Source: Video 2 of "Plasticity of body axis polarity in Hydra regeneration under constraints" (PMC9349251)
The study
The authors cut tissue rings from the body column of Hydra, fuse two rings from separate animals in different relative orientations, and film the composite tissue to study how the polarity of the body axis is determined.

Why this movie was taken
It is one example of the head-to-head configuration, in which the originally head-facing sides of the two rings are joined, so both outer ends of the doublet were originally foot-facing. The animals are Hydra vulgaris (AEP) expressing lifeact-GFP in the ectoderm, but the colours here are cytosolic dyes electroporated into the donor animals before cutting: green is AlexaFluor 647-dextran (10 kD) and magenta is Texas Red-dextran (3 kD), each marking tissue from one ring. Left panel: bright-field; right panel: combined epifluorescence (the supplement's caption gives the opposite sides). The rings were held together on a wire for about 6-8 h before filming in an agarose well at room temperature. The clock shows hours:minutes since excision, 08:15 to 51:15; the paper gives 10-15 min between frames. Scale bar 200 µm.

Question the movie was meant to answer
How does the fused doublet change over time, and which body structures, if any, form where relative to the two labelled tissues?

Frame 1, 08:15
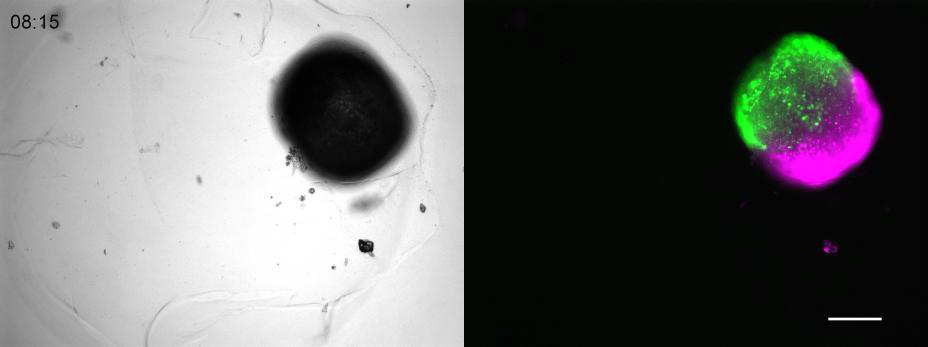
The doublet is a small piece of Hydra body wall: two epithelial layers, ectoderm outside and endoderm inside, separated by mesoglea. Known work shows that each layer carries contractile actin fibres, parallel to the body axis in ectoderm and circumferential in endoderm. Excised tissue also remembers its polarity, normally remaking a head, through a Wnt-based organizer, at its originally head-facing side and a foot at the other.

Here that memory is put in conflict. Both head-facing edges meet at the junction, while both outer ends were foot-facing. If each ring kept its polarity, a head should arise near the junction and feet at the ends; otherwise, one or both tissues must repolarize. The dextrans should be too large to cross gap junctions, so they report each cell's ring of origin.

At 08:15 the rings already form one compact, rounded body roughly 500–550 µm across, probably with its open ends sealed, though the lumen is hidden by opaque tissue. AlexaFluor 647-dextran and Texas Red-dextran tissues occupy adjoining domains. Scattered AlexaFluor 647 puncta near the border probably reflect uneven loading or overlapping tissue rather than proven cell mixing. Loose particles beside the body may be cells shed after wounding. No tentacle, mouth cone or foot is visible, so the outcome is still open.

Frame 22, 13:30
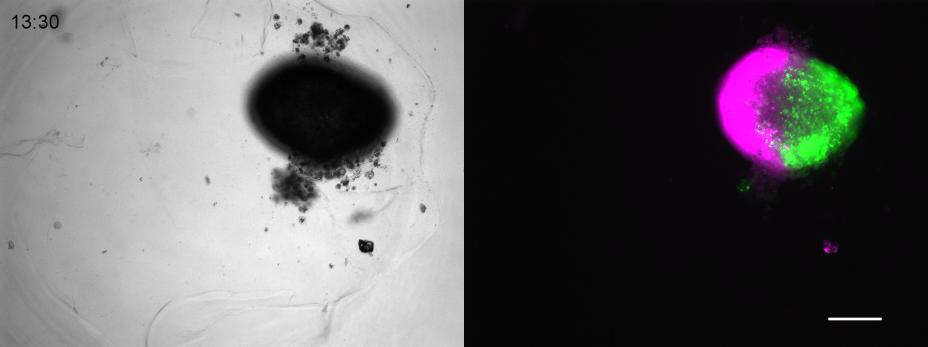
The fused doublet is still healing, contracting and probably losing lumen fluid rather than building body structures. It rolls repeatedly in the well, carrying both dye domains with it, so position has to be read from the dyes. It is drawn out across the tissue border at 08:45, nearly round from 09:00 to 11:00, drawn out along the border by 11:45, round again at 12:45, then oval across the border at 13:30. Such reversible changes, with no constant long axis relative to the border, fit muscle-fibre contraction better than a settled body axis, though rolling also changes the view.

Between 11:00 and 11:15 the body's outline shrinks by about a quarter and darkens, while a dense clump and many loose cells, some faintly dye-labelled, appear beside the AlexaFluor 647 tissue. Hydra spheroids are known to swell osmotically and then rupture, releasing lumen fluid (PMC11925399), so damaged cells were probably expelled through a brief tear. No hole is visible, and the retreating body also uncovered some of them. A smaller cluster had already appeared by the same tissue at 08:45.

The AlexaFluor 647 and Texas Red tissues remain contiguous, with puncta overlapping only near the border, so large-scale mixing is unlikely. No head or foot is recognizable, leaving the polarity conflict unresolved.

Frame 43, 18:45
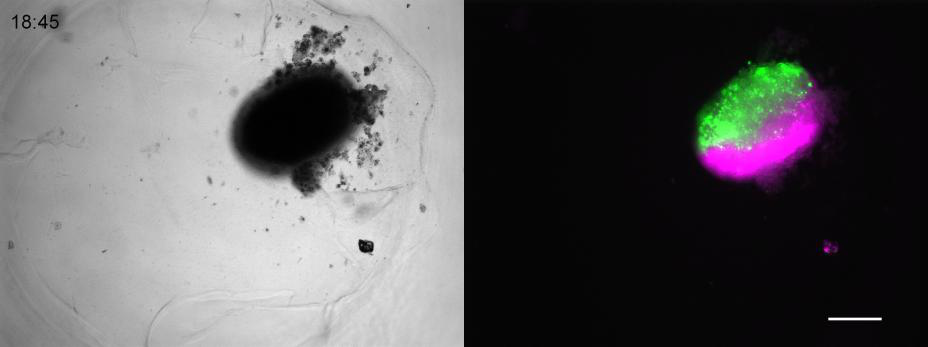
The doublet is still a contractile, unpatterned body, and its long axis still changes relative to the graft border. It shortens into a compact form by 14:15, stretches to about 650 µm across the border at 15:15, with one donor tissue at each end, then rounds up. By 18:45 its long axis lies along the border. The border is seen roughly side-on at both 15:15 and 18:45, so this is probably real deformation by the muscle fibres, not just rolling. The 15:15 stretch follows the donors' original axes, but it does not last and is not evidence of a chosen polarity.

A bright AlexaFluor 647 patch stays beside the border while the view turns, so the apparent domain shifts reflect rotation, not cell migration.

Many loose cells lie beside the AlexaFluor 647 tissue by 14:15, just where the body had retracted. They may have been uncovered, shed, or expelled as the lumen deflated. No tentacle, mouth cone or foot is recognizable.

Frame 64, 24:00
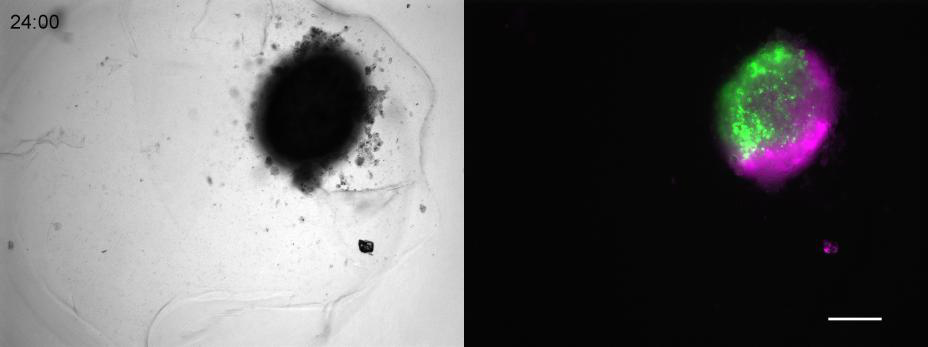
The doublet is still cycling through muscle contraction and relaxation, but it now returns more often to a similar shape. It lies long along the graft border at 18:45, 19:45 and 21:15, interrupted by a tight contraction to about 400 µm at 20:30. At 22:00, however, it stretches briefly across the border, pushing the Texas Red tissue out at one end, and rounds up by 22:15. An axis running along the border would cut across both donors' original axes, but this reversal and the rolling make it only a weak hint.

By 23:15–24:00 the body is broader, about 450 by 500 µm, and the AlexaFluor 647 tissue facing us looks dimmer and sparser than when contracted at 20:30. The body also lets more light through than then. Probably the epithelium is being stretched as the lumen fills osmotically, as known in Hydra spheroids, although a turned view contributes.

Loose cells appear beside the AlexaFluor 647 tissue at 20:30 and are partly hidden again at 21:15. A few clumps were already exposed at 20:15, so much of this is uncovering, although expulsion during the contraction is not excluded. The donor domains stay contiguous, and no tentacle, mouth cone or foot is recognizable.

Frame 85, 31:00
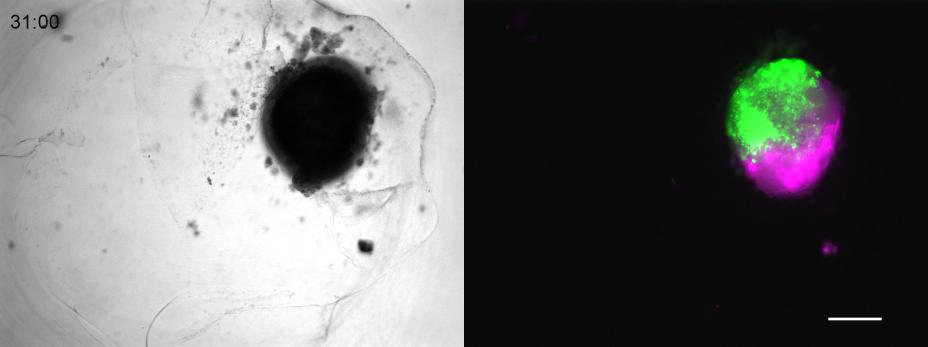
The doublet contracts abruptly at first, after which its contraction cycles become milder and its orientation steadies. By 24:15 its outline has shrunk by about a quarter from 24:00 and darkened, probably through strong contraction with loss of lumen fluid, though no tear is visible. It is stretched obliquely, roughly along the graft border, at 24:45 and nearly round by 25:45. The longer dimension runs across the border at 26:30–27:00 and at 30:00 (about 420 by 500 µm), with one donor tissue at each end. At 27:45 and 30:15–31:00 it is oblique again and the body is almost round. No axis has therefore been settled, along the border or across it.

The same AlexaFluor 647 patches and border stay in view, so the body rolls little and the donor tissues remain cohesive. A dim, punctate area between those patches persists at 31:00, so uneven loading probably explains much of the earlier sparseness. The brightness jump by 30:00 coincides with changed illumination and a recording gap, so it does not show dye accumulation.

The clump by the Texas Red end stays put as the body shifts, suggesting shed cells rather than a foot. No head or foot is recognizable.

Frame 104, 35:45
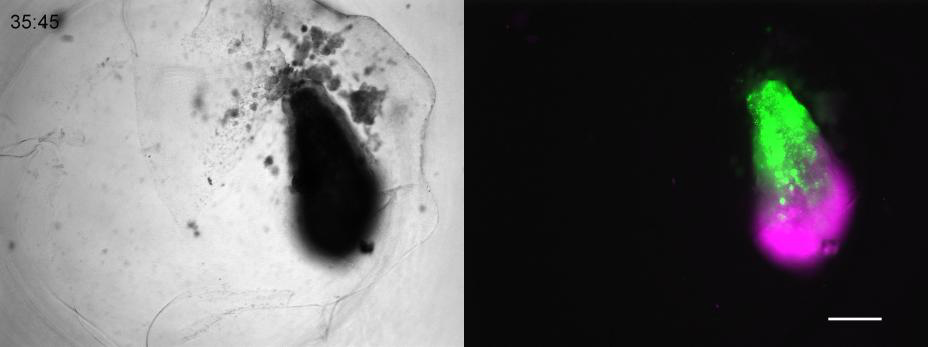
The doublet has started to extend and contract repeatedly along one axis, much as a muscular Hydra body column does. It lengthens to about 750 µm by 31:45, is compact again by 33:15, and after smaller stretches extends to a similar length by 35:45. Both long extensions run across the graft border, with AlexaFluor 647 tissue at one end and Texas Red tissue at the other. This recurrence supports an axis following the ectodermal fibres inherited from both rings, with the layers' fibres probably alternating in action. It does not show which end has which polarity.

In the extensions the AlexaFluor 647 end lies beside the same loose cells while the Texas Red end makes most of the movement. It is not fixed there: at 33:45 the whole body shifts by about 200 µm over the debris, narrowing at its waist, and is back within 15 minutes. The AlexaFluor 647 end, tapered in both extensions, may be adhering weakly; an early foot is possible, as are mucus or trapped debris. The Texas Red end is narrow at 31:45 but blunt at 35:45, so its shape is not settled. The dye patches deform with the body and remain contiguous. No tentacles, mouth cone or definite foot are recognizable.

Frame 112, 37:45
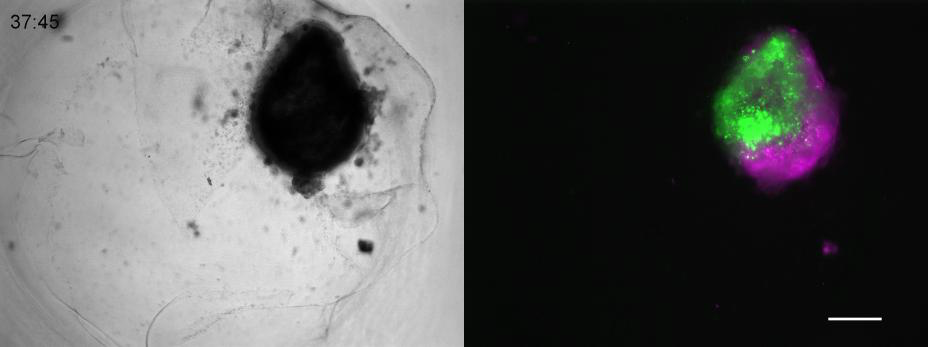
The doublet keeps contracting and re-extending along the same axis, then shifts and turns. It shortens from about 740 µm at 35:45 to a blunter body by 36:45, re-extends to about 650 µm at 37:00 and 800 µm at 37:15, then contracts to about 500 µm at 37:30. Throughout, the AlexaFluor 647 end stays by the loose cells while the Texas Red end travels, so the muscle is still working along one axis across the graft border.

Between 37:30 and 37:45 the whole body moves about 170 µm over that debris, while a small particle in the well stays put. The Texas Red tissue now lines one whole flank and a bright AlexaFluor 647 patch lies near the border, which fits rolling rather than cell migration. This release weakens my suggestion of an early adhesive foot at the AlexaFluor 647 end; weak snagging in debris or mucus is likelier.

The clump now beside the Texas Red end could be uncovered, carried or expelled material; it is not a recognizable foot or tentacle. Polarity remains unresolved.

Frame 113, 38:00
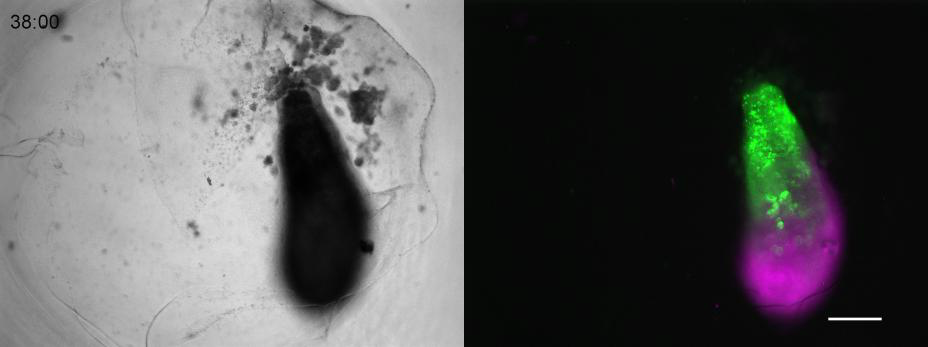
The doublet makes its longest extension so far, from about 600 to 840 µm within 15 minutes, and takes on the outline of a Hydra body column. It again lengthens across the graft border, with circumferential endodermal fibres probably squeezing the body while the ectodermal fibres relax.

The AlexaFluor 647 tissue narrows to about 150 µm with a blunt tip, while the Texas Red tissue stays broad and rounded. Taper has now recurred at the AlexaFluor 647 end, so a stalk-like foot region is possible there, consistent with its original foot-facing polarity. Circumferential contraction alone could also explain it, and no basal disc or tentacles are recognizable.

Both ends move the same way, the Texas Red end farther, so the body also glides or is pushed; the AlexaFluor 647 end is not firmly anchored. Most cell clumps now exposed beside that end lie where the body had been, and one was already partly visible, favouring uncovering over fresh expulsion. The clump by the Texas Red end is now hidden, probably covered.

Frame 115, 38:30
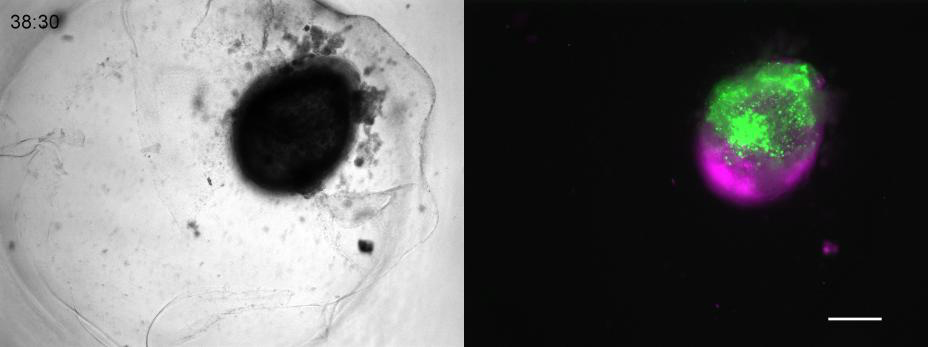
The doublet contracts strongly along the axis it had just extended, shrinking from about 840 µm at 38:00 to 690 µm at 38:15 and to an oval of roughly 450 by 520 µm at 38:30. The ectodermal fibres, which run along each donor's original axis, are probably shortening both tissues together.

At first the AlexaFluor 647 tip stays among the debris while the Texas Red end draws in. By 38:30 that tip has disappeared into a broad, blunt surface pushed further into the debris. This weakens my suggestion of a stalk-like foot region: the taper looks largely like a muscular shape, though an early foot is not excluded. AlexaFluor 647 puncta crowd near the border, probably through tissue compression plus some turning.

The small dense particle with Texas Red signal that the body had reached stays put as it withdraws. It has lain in the same place since 08:15, so it is neither newly shed cells nor part of the Texas Red end. No head or foot is recognizable.

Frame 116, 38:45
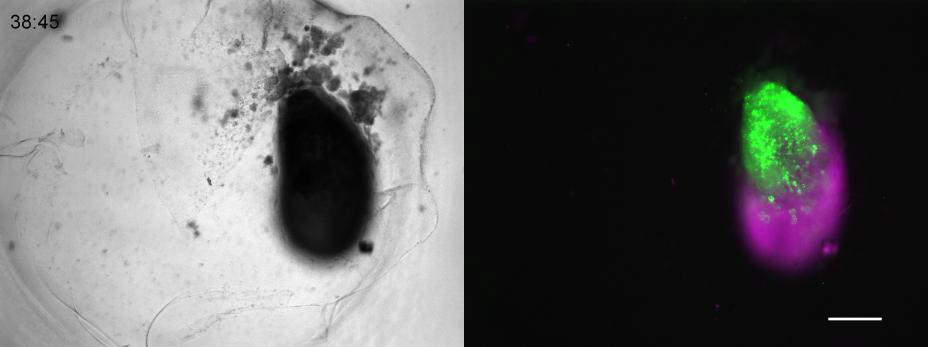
The doublet re-extends within 15 minutes of its strong contraction, from an oval of roughly 450 by 520 µm to about 670 by 370 µm. It narrows as it lengthens, as expected if circumferential endodermal fibres squeeze the body while the ectodermal fibres relax. The long axis again runs across the graft border, so both donor tissues still act as one muscular column.

The taper returns at the AlexaFluor 647 end, while the Texas Red end stays broad and rounded. Such quick reversal fits a muscular shape, but its recurrence at the same end keeps a regional difference, perhaps an early foot, possible. That end also withdraws slightly from the debris, uncovering clumps, and comes back to nearly the place it held in earlier extensions. The Texas Red end advances farther, up to the particle in the well. The AlexaFluor 647 end is therefore at most loosely tethered.

Texas Red tissue now lines more of one flank, probably through turning. Sparse puncta over it near the border fit overlapping tissue better than wholesale mixing. No tentacles, mouth cone or definite foot are recognizable.

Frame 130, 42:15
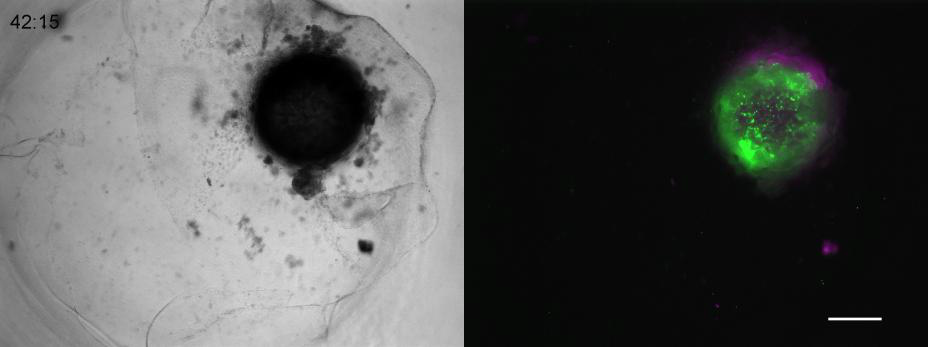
The doublet still works as one muscular column, and its lumen is probably swelling with fluid. It alternates every 15–30 minutes between short and long: about 560 µm at 39:15, 750 at 40:00, 620 at 40:15, 850 at 40:30, 690 at 40:45, and about 950–1,000 µm from 41:00 to 41:30, its longest so far. It shortens to about 570 µm by 41:45, as if the ectodermal fibres now dominate. The extended outline is about 30% larger by 41:00–41:30 than at 38:45, and the column lets more light through, as expected if osmotic filling stretches and thins the wall.

In each long extension the AlexaFluor 647 tip returns to nearly the same spot, and from 41:00 to 41:30 it stays there as a narrow neck while the broad Texas Red end swings sideways. At 40:15 and 40:45 that end is broad and pushed into the debris. This favours a loose attachment, perhaps an early foot, though snagging remains possible.

By 42:15 the body is round, about 440 µm across, with AlexaFluor 647 tissue facing us and Texas Red only a rim on the opposite side from before. The whole body has probably tipped nearly end-on; whether this broke any attachment is unclear.

The clump now beside it was a darker patch in the same place beneath the body, so it was uncovered; it is not a foot. Clumps on ground that was clear at 40:00 appear beside the Texas Red end by 40:15, probably newly shed or carried there. No head or definite foot is recognizable.

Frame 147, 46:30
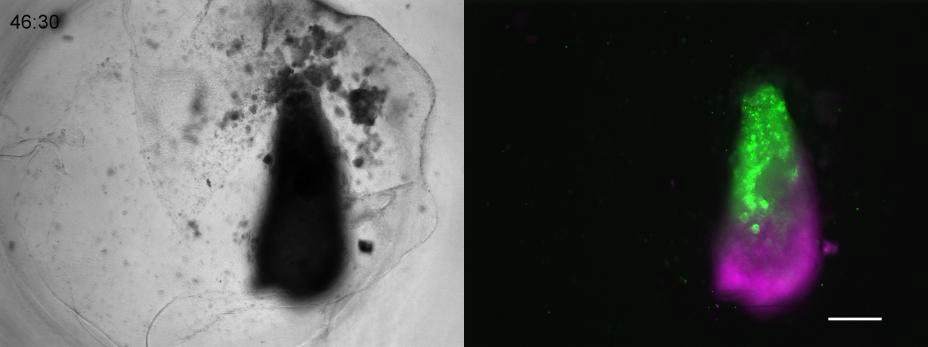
The doublet swells to its largest size and then collapses, and its Texas Red end later shows the first hint of a structure. At 42:30 it is about 1,000 µm long, wide and pale, and at 42:45 it is a globe of about 530 by 660 µm. By 43:00 the extended column is slim and dark, with an outline about 40% smaller than at 42:30. Lumen fluid has probably escaped through a tear or an early mouth, as known in swelling Hydra spheroids (PMC11925399), though no opening is visible. Muscle cycles continue, with about 430 by 520 µm at 44:30 and 790 µm at 46:30. The scrambled dye domains at 43:45 mean the body moved between exposures, not that the tissues mixed.

The Texas Red end swings to the opposite side by 45:00, blurred as if lifted off the floor, and then back. The AlexaFluor 647 end stays within about 200 µm and tapers again in the debris at 46:30. This fits pivoting on a weakly attached early foot, although snagging remains possible.

From 44:45 small corners project from the Texas Red end: two at 44:45, two at 45:45, a blurred projection and a corner at 46:15, and one corner at 46:30. They may be tentacle buds or just folds. A head there, at an originally foot-facing edge, would mean that ring had reversed polarity, but no mouth cone or definite tentacle is visible.

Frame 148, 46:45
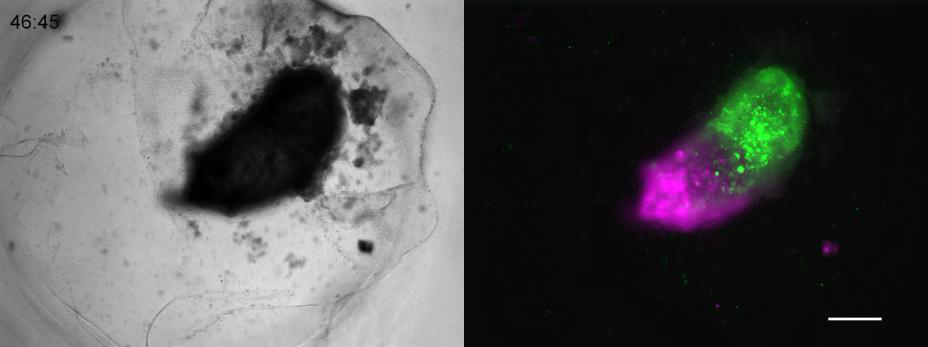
The Texas Red end now looks more like an early head, because three projections stand out around it instead of one or two corners. A short, blurred finger, probably above or below the focal plane, extends from the tip. A blunt corner sits on one flank, close to a rounded Texas Red-bright knob, and a smaller point lies on the other. This spacing fits tentacle buds encircling a future mouth region and weakens the simple-fold explanation for the earlier corners, although contraction folds remain possible and no mouth cone is visible. If it is a head, that originally foot-facing edge has reversed polarity.

The body also swings through roughly 45–50° in 15 minutes, with the Texas Red end sweeping widely while the AlexaFluor 647 end stays in the debris. This again fits pivoting on a weakly attached foot, or snagging. That end changes from tapered to broad and rounded, so its taper still depends on muscle state. Most clumps now exposed lie where the body had been, favouring uncovering.

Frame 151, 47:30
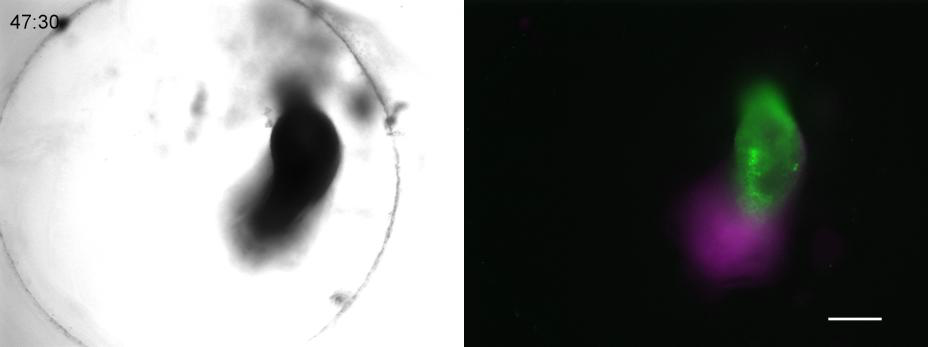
The doublet now behaves like a polyp anchored at one end and raised off the floor. The AlexaFluor 647 end stays in the debris while the Texas Red end swings up to one side by 47:00, then back past its earlier position by 47:30. At 47:00 and 47:15 the Texas Red end is blurred while the floor debris is sharp, so it has lifted. By 47:30 the focus has moved above the floor: the middle of the body is sharp, but the narrow AlexaFluor 647 tip is blurred like the debris, consistent with a bent column rising from it.

Holding up a body now at least 700 µm long favours a working foot at this originally foot-facing end over passive snagging, although sticky debris could still help and no basal disc is resolved. Ectodermal fibres shortening more on one side probably bend the column.

The Texas Red end is too defocused to confirm tentacle buds, and its dimness does not show dye loss. The head there remains tentative.

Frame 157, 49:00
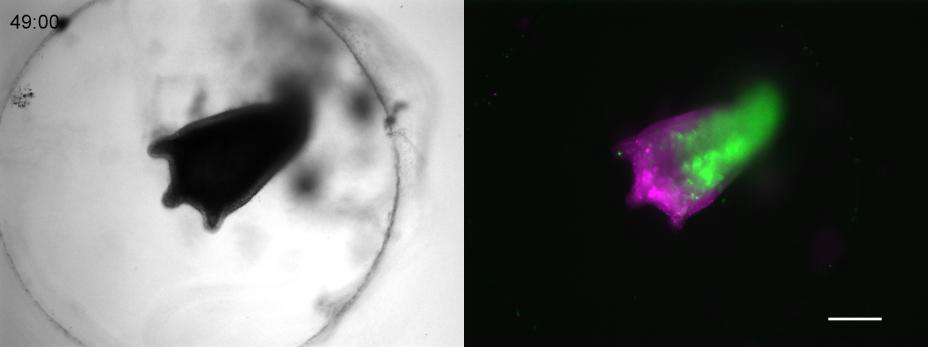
The doublet now has a recognizable head: once the Texas Red end comes into focus at 48:15, it bears a finger about 200 µm long plus shorter buds, several stubs ring it at 48:30, and three are spaced around it at 49:00. These are tentacles, not folds: they recur through large changes in body shape and carry Texas Red, so that ring's cells built them. A Wnt-based organizer has therefore probably formed at an originally foot-facing edge, meaning that ring reversed its polarity, while the AlexaFluor 647 ring apparently kept its own.

The column swings by roughly 80–90° between exposures and cycles from about 950 µm at 48:15 to 700 µm, then 1,000 µm, then about 630 µm at 49:00, with the tentacles short again. The AlexaFluor 647 end stays put and out of focus, supporting a working foot, though no basal disc is resolved.

A bright AlexaFluor 647 spot lies at the edge of the head at 48:30, and a fainter one sits on a tentacle tip at 49:00. They may be cells that travelled from the other ring, or stuck or engulfed debris.

A granular cluster appears just beyond the head at 48:45 and remains. It may have been expelled through a mouth, or shed; no opening is visible.

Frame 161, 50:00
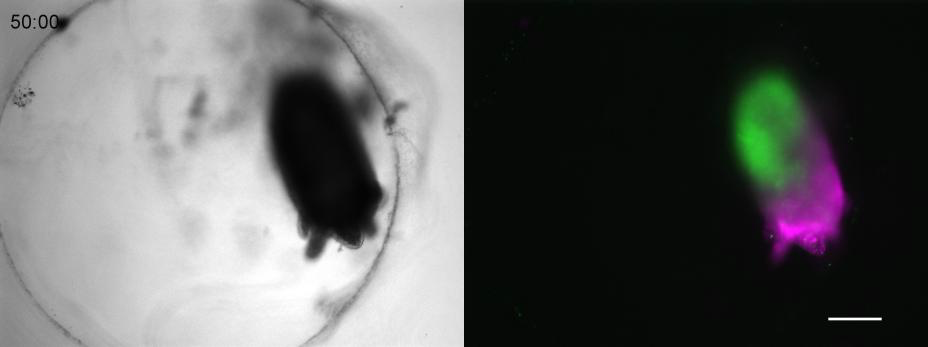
The doublet now has a working polyp layout, with a tentacled head in Texas Red tissue and an anchored lower column in AlexaFluor 647 tissue. The tentacles persist as the body turns: two rounded fingers, each about 100 µm long, are sharp at 49:15, and by 50:00 one finger and several shorter stubs stand in a cluster. A paler outer rim, probably ectoderm, continues from the body onto the tentacles, so they appear to be outgrowths of the body wall. Their knobbly surface may reflect stinging-cell batteries.

The column swings aside at 49:30, with the head defocused and probably tilted, then returns. It lengthens from about 580 to 900 µm by 49:45 and shortens to about 700 µm by 50:00. The AlexaFluor 647 end shifts much less, changing between a narrow stalk and a blunt end. This supports attachment plus reversible muscle action, though no basal disc or mouth is resolved. The layout continues to favour polarity reversal in the Texas Red ring only.

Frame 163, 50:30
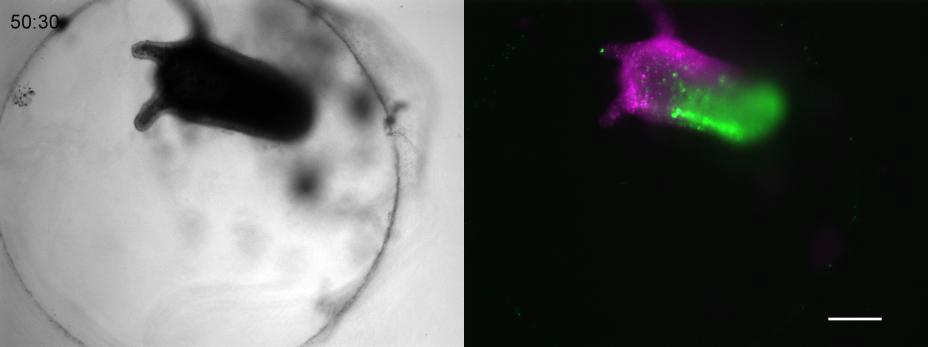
The new polyp's head still bears at least three spaced tentacles, confirming that the Texas Red ring has organized a tentacle whorl rather than a single outgrowth. At 50:30 two stand about 100 µm long on either side of the blunt head, and a longer, defocused third extends beyond the field. Their spacing persists as the column swings roughly 120° in 30 minutes, probably by uneven shortening of the ectodermal fibres. The head is Texas Red and the lower column AlexaFluor 647, still favouring reversal in the Texas Red ring alone.

The AlexaFluor 647 end is tapered and blurred at 50:15, then blunt and shifted by about 150 µm. That fits pivoting on a hidden foot, but slipping is possible; no basal disc or mouth is resolved.

Sparse AlexaFluor 647 puncta lie within the Texas Red tissue, and one is again at a tentacle tip, as at 49:00 and 49:45. Its return there favours material held in or on a tentacle. They may be migrating stinging-cell precursors, known to travel headward in Hydra, or engulfed or stuck debris; the main domains remain separate.

